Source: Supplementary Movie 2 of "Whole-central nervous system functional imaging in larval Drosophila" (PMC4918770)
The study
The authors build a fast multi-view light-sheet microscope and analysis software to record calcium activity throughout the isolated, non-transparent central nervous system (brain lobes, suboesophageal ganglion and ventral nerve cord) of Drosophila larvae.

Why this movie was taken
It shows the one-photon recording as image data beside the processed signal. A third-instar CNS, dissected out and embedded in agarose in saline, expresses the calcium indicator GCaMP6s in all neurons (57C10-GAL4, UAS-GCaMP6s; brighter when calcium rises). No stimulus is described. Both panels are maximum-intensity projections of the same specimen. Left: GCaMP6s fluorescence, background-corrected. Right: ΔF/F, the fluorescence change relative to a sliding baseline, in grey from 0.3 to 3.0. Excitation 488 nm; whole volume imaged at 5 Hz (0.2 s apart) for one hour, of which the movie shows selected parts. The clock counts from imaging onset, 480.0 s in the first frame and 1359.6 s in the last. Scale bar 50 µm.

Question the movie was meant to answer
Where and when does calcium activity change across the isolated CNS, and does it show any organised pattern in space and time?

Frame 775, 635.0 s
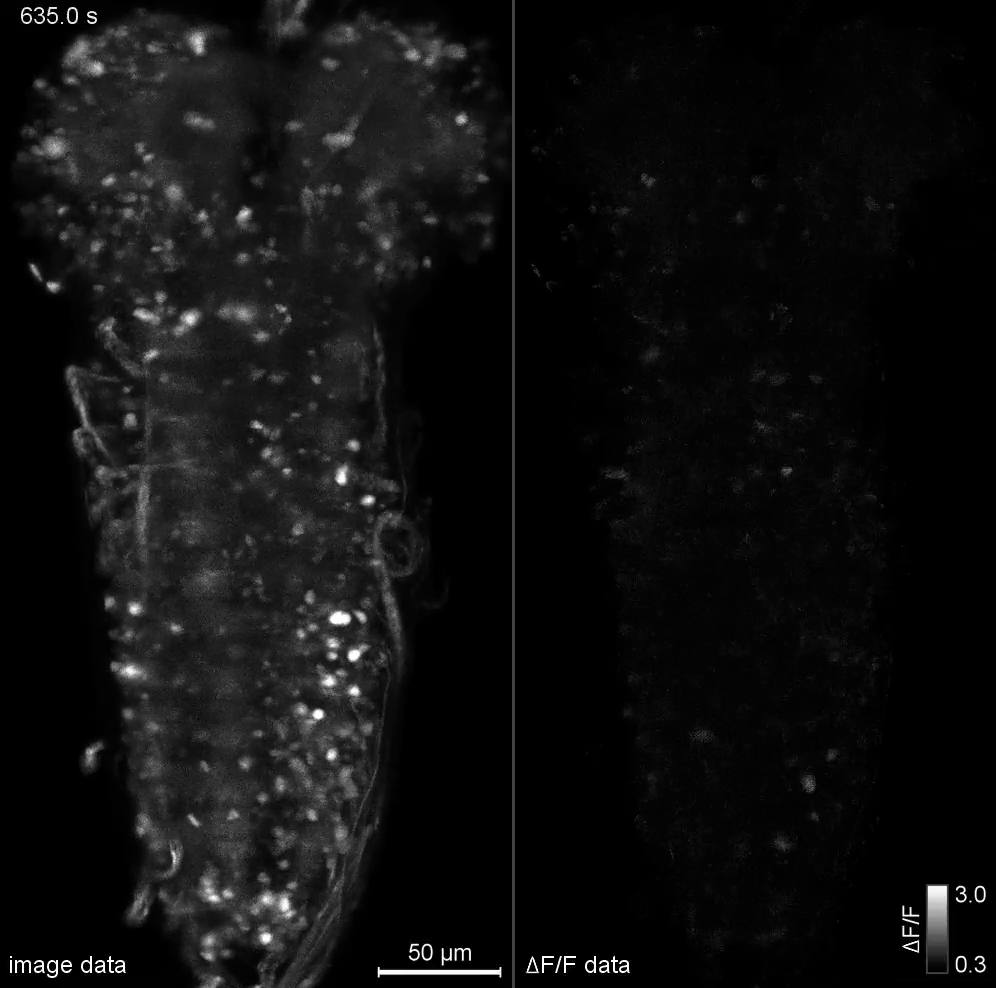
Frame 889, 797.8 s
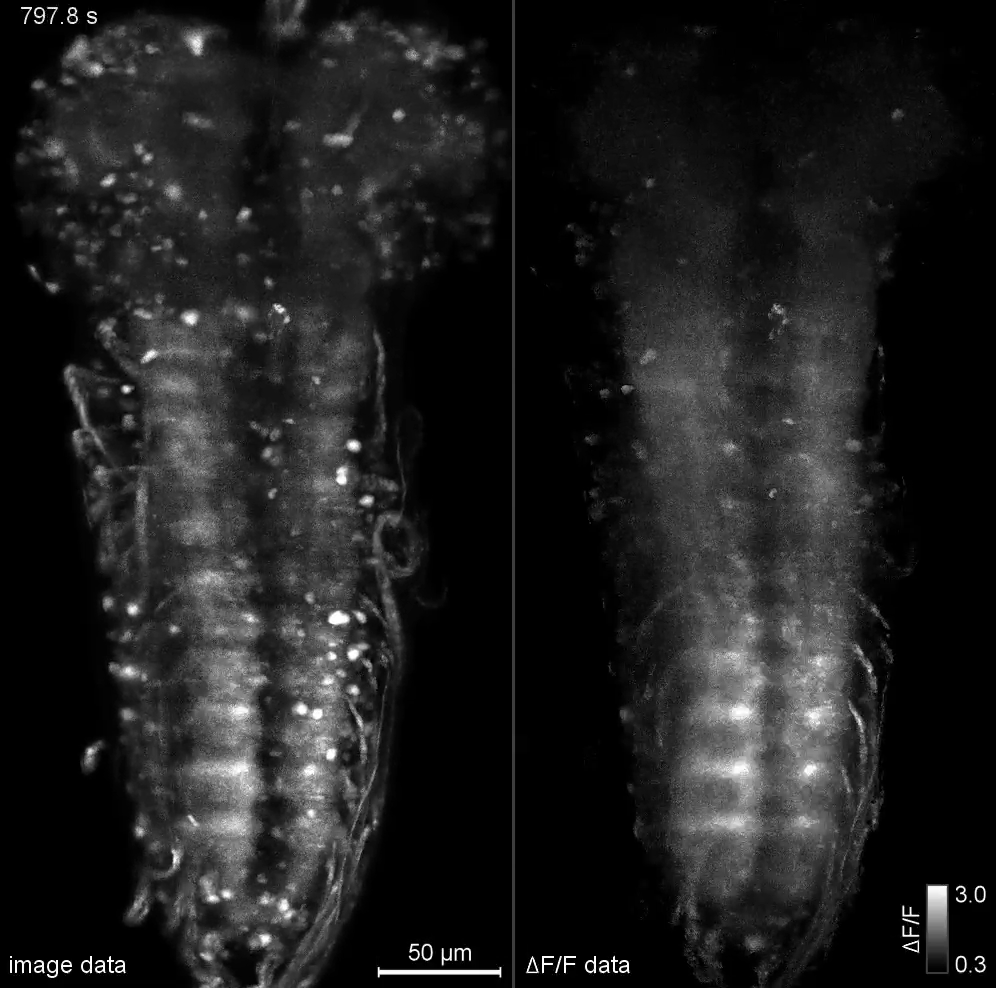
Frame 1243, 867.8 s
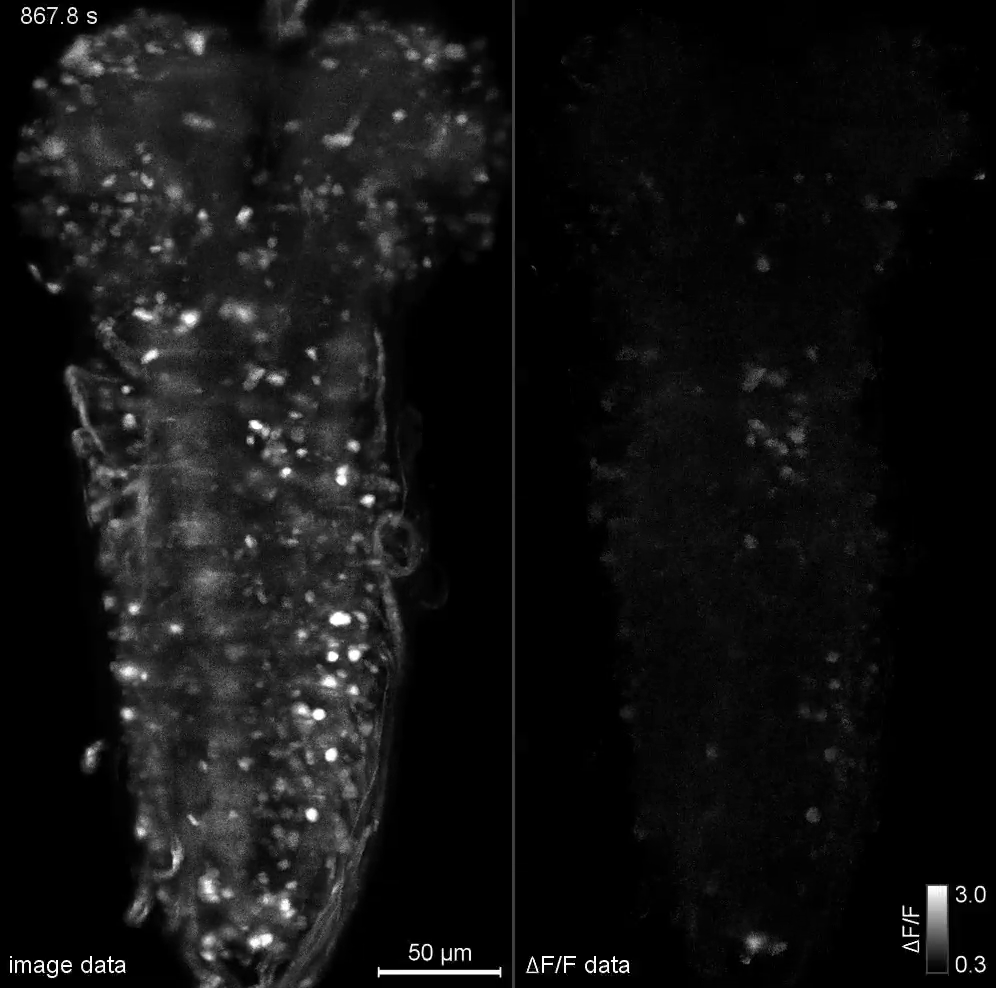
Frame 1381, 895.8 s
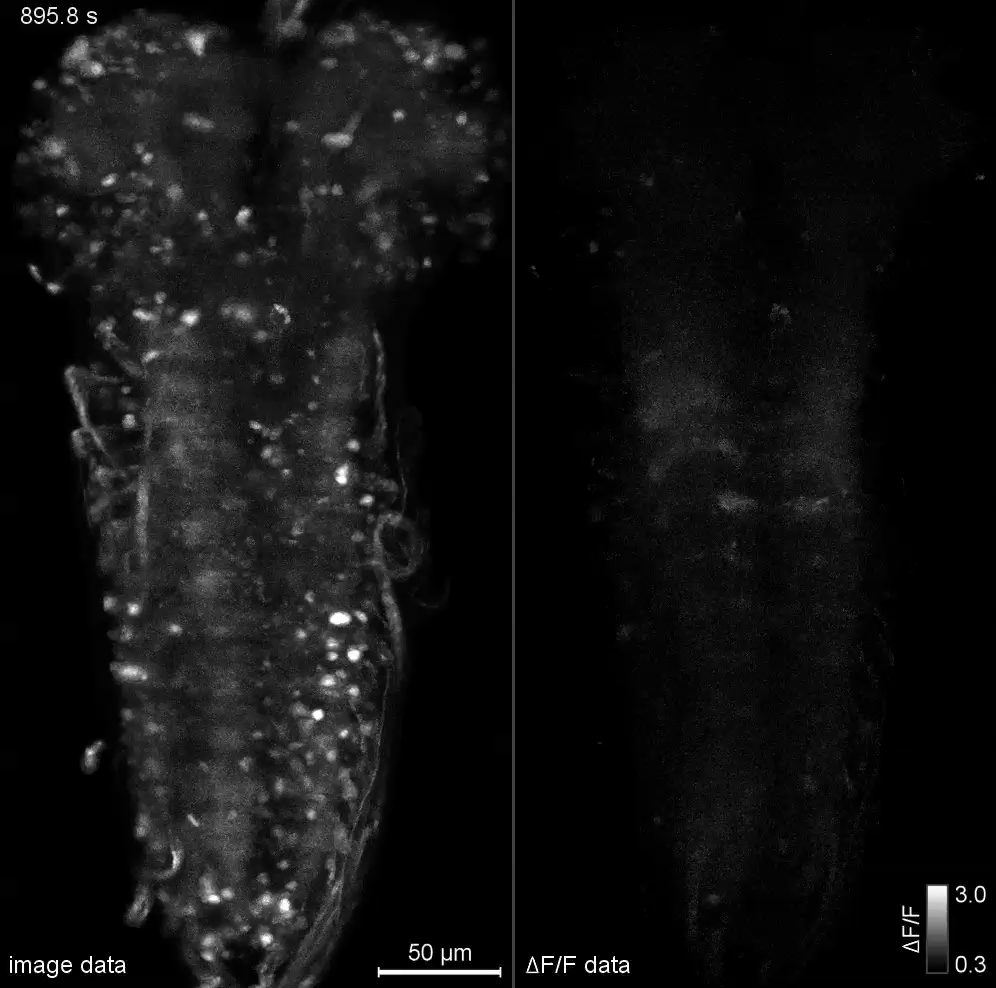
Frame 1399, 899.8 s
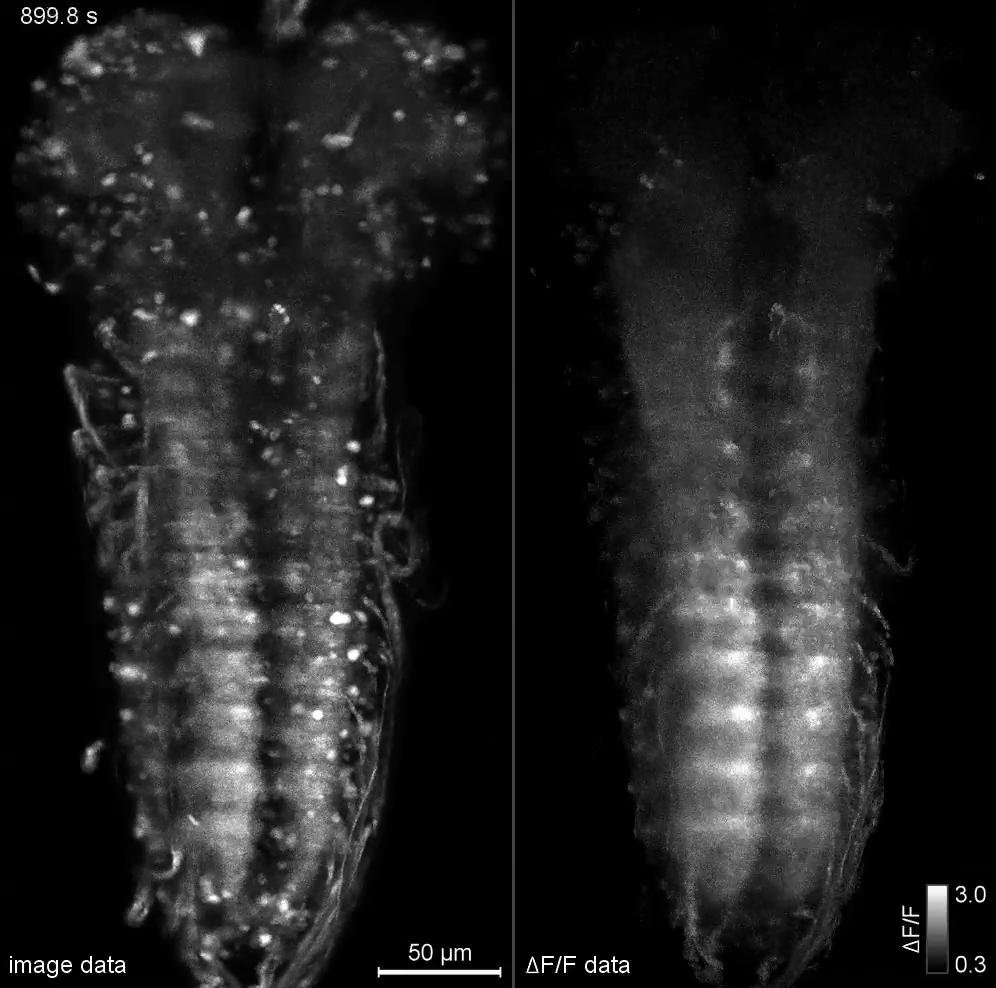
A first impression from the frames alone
One fixed pair of medial patches recurs before or during forward-type events, far ahead of the active hind end. Seen: at 592.0 s and 895.8 s a left-right pair of narrow transverse patches lights in one segment while the neuropil around it is almost dark. The same position is occupied at 1260.6 and 1263.6 s, now as part of a ladder of pairs running from anterior abdomen into thorax, with dimmer segments between the ladder and the active hind end. The match in position across more than 11 minutes suggests the same neurites each time. A nearest-neighbour excitation chain does not predict this jump over inactive segments. Inference: a long-range ascending population warns or gates anterior segments before a forward wave arrives. It could be excitatory priming, or inhibition that holds them back until the front comes. At 895.8 s the pair appears before strong hind-end activity, so it may also take part in choosing the forward direction.

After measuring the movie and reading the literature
Front nerve-cord spots light before forward waves arrive
In one isolated fly-larva nervous system, small paired spots beside the midline in several front segments lit up seconds before each of eight forward activity waves reached them, much as published for neurons that fire together across segments just before a forward wave.

First, what is missing: cell identity, fibre direction and cause cannot be tested in these files, and no second specimen gave a fair test.

The isolated nerve cord makes waves of activity from tail to front (forward) or front to tail (backward). If each segment merely excited its neighbour, a front segment should stay quiet until the wave arrives. The first reader noticed paired midline spots that break this rule. They are real.

The pair near the thorax-abdomen border returns to almost the same place over more than eleven minutes without image drift, with further pairs about one per segment. In 8 of 8 forward waves both members were already lit two to five seconds before the local front; in 14 backward waves only one showed this. The pair reached half height a median 4.5 s before the forward wave and its surroundings at +0.2 s. Few random positions ramp as much.

Several measurements narrow the claim. Most backward waves ran over bright tissue that could hide a patch; of two with dim tissue, one was lit and one was not. The pair also lit with a quiet tail before a mixed bout and weakly before a backward bout. It led the tail in only 5 of 8 forward waves. The ladder is not strictly simultaneous: its sites follow one another with delays like those of the wave itself, although cut-off by the arriving front could cause this. In backward waves the spots flash after the local front passes.

So long-range activity ahead of forward waves is supported; an ascending warning, gating or direction-choosing role is not shown.

The nearest explanation is published. Liu and colleagues (2023) found A31c and A26f neurons co-active across abdominal segments before forward waves in the same kind of preparation, overlapping preparatory activity in A6-A7, with neurites dorsally near the midline. Movie 1 places these beads near the dorsal side too. The match in time and place makes this network the best candidate, though identity is inferred.

The source paper plots part of it: medial dorsal regions in thorax and at the border rise with A8 and before A1 in forward waves and peak soon after A1 in backward waves (Fig. 4). The text names only peaks during both wave types. Fig. 5 and Supplementary Fig. 7 concern cell bodies.

What may remain new is modest: apparent continuation into thorax, the border pair sometimes first, and the backward flash, all from one specimen.

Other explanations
1. Ascending signal from posterior abdomen (the first reader's mechanism): about 25%. For: coupling to hind neuropil near zero lag, r about 0.8-0.9 in forward waves; delayed relative to the local front in backward waves. Against: the hind end is not first in 5/8 waves and at frames 826, 1376-1381 and 2506.

2. Shared descending or thoracic bout-start drive, without the A31c/A26f cells: about 15%. For: thoracic neuropil rises at the same bout starts. Against: within bouts the ladder follows each wave.

3. An early sequential precursor wave travelling forward in a subset of neurites: about 8%. For: the 556-to-446 delay equals the wave's own local delay. Against: contrast is cut short when the local front arrives, which would create such an order.

4. Forward-specific gate or direction choice in the strong form: about 5%, as an added role. Against: frames 826-866 and 1676-1681, backward peaks, 1 of 2 low-background backward waves lit. Gating was never tested.

5. Display, drift or projection artefact: under 3%. Zero drift, random-position control, raw panel, separate beads in lateral view.

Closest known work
PMC10409504 (Liu 2023, opened in passages) is nearest. Same: fictive forward locomotion in isolated third-instar cord, multi-segment co-activation before the forward wave, overlap with A6-A7 preparatory activity, dorsal near-midline neurites. Differs: identified GABAergic cells, abdominal drivers only, activity mainly between waves. Left as new here: apparent continuation into thorax, the border pair lighting alone, a post-front flash in backward waves seen in pan-neuronal data.

PMC4918770 (source, opened): same spots plotted in thorax/border; no ladder or lead stated.

PMC6572865 (Kohsaka 2019, opened in passages): direction-biased feedback neurons acting on the adjacent segment behind the front, not far ahead.

PMC4637366 (Pulver 2015, opened in passages): the fictive waves; no early medial ladder in the passages read.

PMC4829418 and PMC8134441 (not opened; abstracts): A27h/GDL in phase with the wave; Canon wave-like in backward locomotion. Neither matches the early ramp.

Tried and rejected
Automatic wave direction mislabelled events when adjacent waves fell in the window, so 8 clear forward and 14 backward waves were picked with the kymograph. The y612 site follows the local front (lag 0.15-0.24 s) and the right y400 ROI has negative contrast; both dropped. 'Synchronous ladder' narrowed because of measured delays. 'The border pair always leads the hind end' rejected: 5/8. 'Absent before backward waves' weakened: only 2 fair comparisons, split 1:1. First Movie 4 analysis ran out of memory. Depth not measured numerically; no cell traced; only 1 Hz of the 5 Hz data was available.

